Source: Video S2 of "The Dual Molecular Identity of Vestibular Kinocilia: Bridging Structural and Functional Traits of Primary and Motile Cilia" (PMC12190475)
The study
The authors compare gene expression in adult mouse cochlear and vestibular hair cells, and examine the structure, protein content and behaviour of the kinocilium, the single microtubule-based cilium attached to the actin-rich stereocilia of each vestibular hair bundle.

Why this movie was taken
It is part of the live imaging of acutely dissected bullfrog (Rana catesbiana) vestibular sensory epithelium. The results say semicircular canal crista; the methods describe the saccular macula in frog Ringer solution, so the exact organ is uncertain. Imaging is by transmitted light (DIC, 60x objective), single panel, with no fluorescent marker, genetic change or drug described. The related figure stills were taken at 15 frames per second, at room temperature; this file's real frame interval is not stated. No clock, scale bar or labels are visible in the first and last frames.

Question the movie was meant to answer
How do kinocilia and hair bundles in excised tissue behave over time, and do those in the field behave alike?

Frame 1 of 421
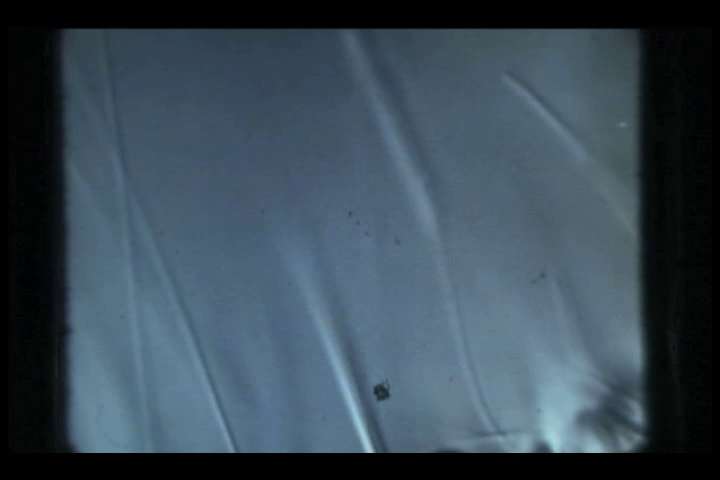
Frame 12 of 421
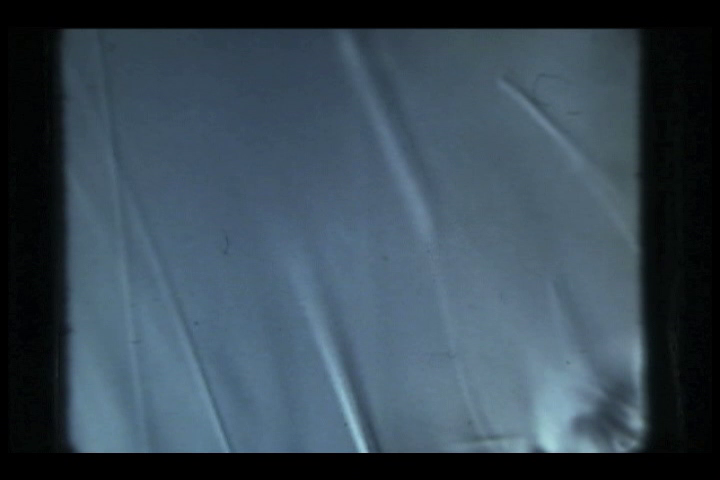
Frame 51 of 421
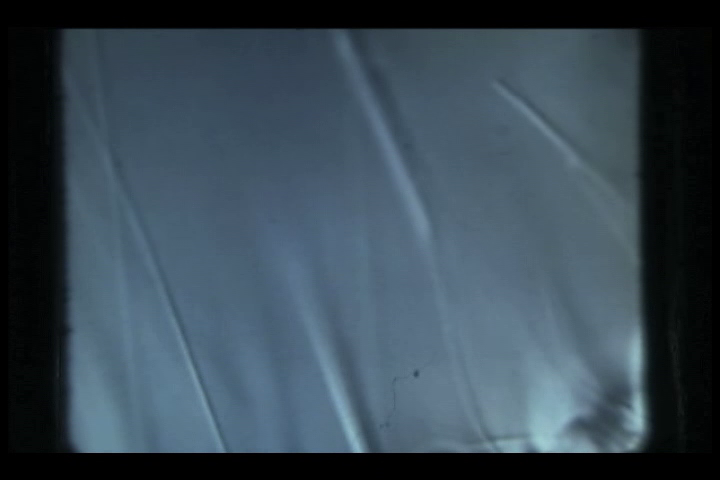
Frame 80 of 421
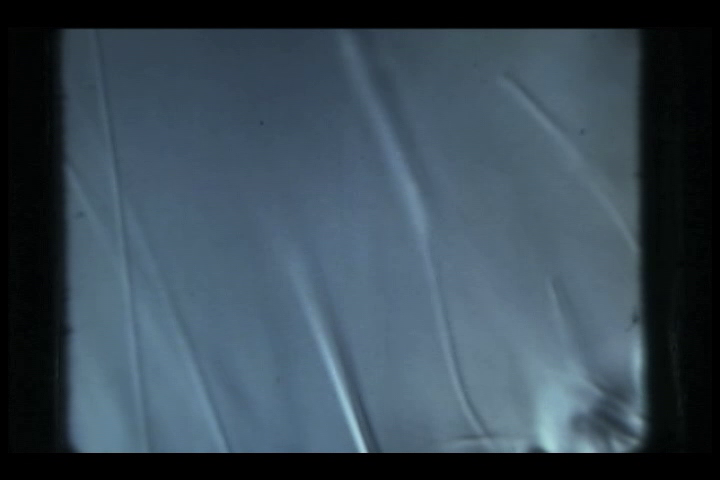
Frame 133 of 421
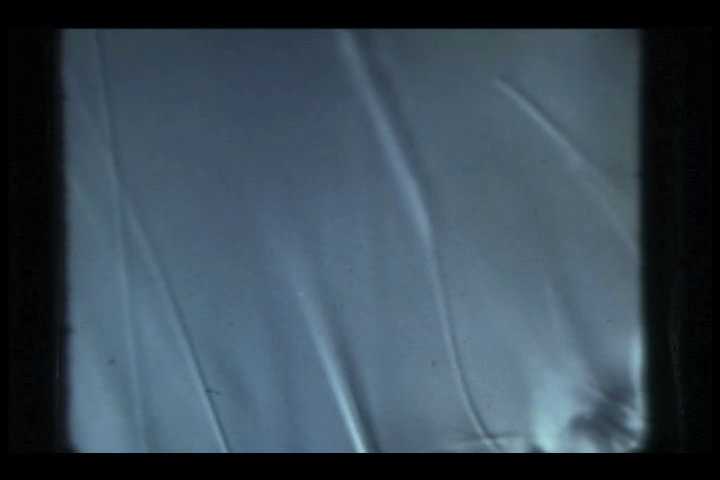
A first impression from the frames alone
A vestibular kinocilium beats spontaneously, with bends that start near the tissue and travel outward. Seen: the shaft repeats deep bend, clump-side swing and straighter return through the whole movie. At 271-275, and again from 410 to 412, curvature appears near the tissue and is farther out in the next distinct images. The shaft moved opposite to the tissue shift at 403-406. Established: outward-travelling bends are typical of dynein-driven axonemes, whereas kinocilia are usually treated as passive couplers of the hair bundle. Inference: this kinocilium generates force within its own axoneme. Motility of inner-ear kinocilia may have been reported in other animals, so the novelty needs a literature check.

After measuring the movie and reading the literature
Frog balance-cell cilium beats like a tail
In tissue cut from a bullfrog's balance organ, one long cilium beats steadily, its main bend reaching the part near the tissue before the part farther out, as the source paper itself reports in general terms.

What is missing comes first. Nothing in these files tests the cause: there is no dynein block, ATP depletion, still-bath control or cell marker for the frog shaft, and the two movies may show one cell. What can be said is about the motion.

The shaft beside the tissue clump beats. The file is transferred cine film with about every fifth frame a near-copy, leaving 340 distinct images. The cycle lasts 10.7 +/- 0.9 frames over 17 beats before a refocusing interlude and 8.6 +/- 0.8 over 14 beats after it. Each cycle has a deep leftward bow, a clump-side bend and a straighter return.

The travelling bend separates an active cilium from a rod shaken at its base. For the leftward bow the order is consistent: the outer row lagged in 25 of 25 usable beats here (15 + 10) and 10 of 10 in the companion movie, with one miss among the repeat settings. For the clump-side bend the evidence is weaker. Phase averages show it low first and higher later, but beat-by-beat timing agreed in only 13 of 16 and 7 of 12 beats, with no order among lower rows in the second segment. A simpler phase fit also failed to show a clean gradient.

Shake does not explain it: the clump moves 0.03-0.04 px at the beat frequency and the far-left shafts at most 0.1 px. During the tissue shift at frames 402-407 the shaft moved the other way. Force made within the shaft is therefore the best account, as an inference. Dynein and hair-cell identity are untested, and the paper names two different organs.

None of this is new. The source paper cites this video for spontaneous flagella-like kinociliary beating, shows stills in Fig. 7B and argues for a force-generating kinocilium. It cites older frog and eel reports; the eLife version adds that the eel authors linked beating to tissue deterioration.

Two small points remain. The stated ~10 Hz cannot be recovered from this file, and 15 frames per second could not sample it; the later version says 5-10 Hz. Filming speed is unknown, so this is an open calibration question. And a second shaft at upper right moves in step with the beating one (R 0.83-0.89, against 0.16 and 0.52 for the left bundle), probably by fluid drag. Fast timestamped imaging with a dynein or ATP block on an identified hair cell would settle the motor.

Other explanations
1. Motile cilium of a non-sensory cell or a foreign flagellate against a bundle (about 15%). For: only one shaft in the field beats strongly; the authors see this in ~1-5% of crista cells; no marker; organ given as crista in Results and saccular macula in Methods. Against: it rises from the epithelial edge and the thick segment moves in step.
2. Bath flow, vibration or stage shake (about 5%). Against: clump beat-band motion only 0.03-0.04 px and a base-first order. No still-bath test.
3. Transduction-driven bundle oscillation dragging the cilium (about 5%). Against: thick segment moves about 1 px at the beat frequency while the shaft ranges over 11-26 px. The tip-link cut was done in mouse only.
4. Beating released by tissue deterioration. Compatible with the main reading; the eLife version reports that Ruesch and Thurm saw kinocilium beating only then. Tissue condition is not recorded here.
5. Film-transfer or aliasing artefact. Duplicates were removed and a beat spans 8-16 smooth frames, so the order is unlikely to be aliasing, but true frequency cannot be read from the file.

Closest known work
Nearest: PMC12190475 (opened), the source, which makes the same claim from the same movie. Left as new: only the per-beat base-to-tip lag and the in-step motion of a second shaft, both small additions.
PMC13108966 (passages opened): eLife version, same claim, 5-10 Hz; cites Flock et al. 1977 (frog) and Ruesch and Thurm 1990 (eel) for flagella-like kinocilium beating. Those two were not opened.
PMC13143272 (opened): eLife Insight on the same result; calls the motion whip-like and earlier sightings few.
PMC3555896 (opened): zebrafish otic vesicle; most cilia, including the kinocilia, immotile, motile cilia at the poles; different species, stage and result.
PMC4634766 (abstract only): spontaneous hair-bundle oscillations synchronised by beads; different structure and drive.

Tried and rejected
Whole-row phase fit: no clean gradient before the interlude, mixed after it; it blends the bowed position with the faint clump-side image. First leftmost-time version used rows too near the edge: 0-2 usable beats, and one media-3 row (330) came out earlier in the single beat compared. Reference rows 400 and 310 were chosen after that failure; the order then held at six other settings. Clump-side bend timing by beat: mixed, so I claim that bend's travel only from images and phase averages. The tracker also locks on to drift in still strips (33-57% of frames), so beat-frequency displacement is the negative control. The shorter beat after refocusing is real in frame counts, but film speed is unknown, so no biological claim.

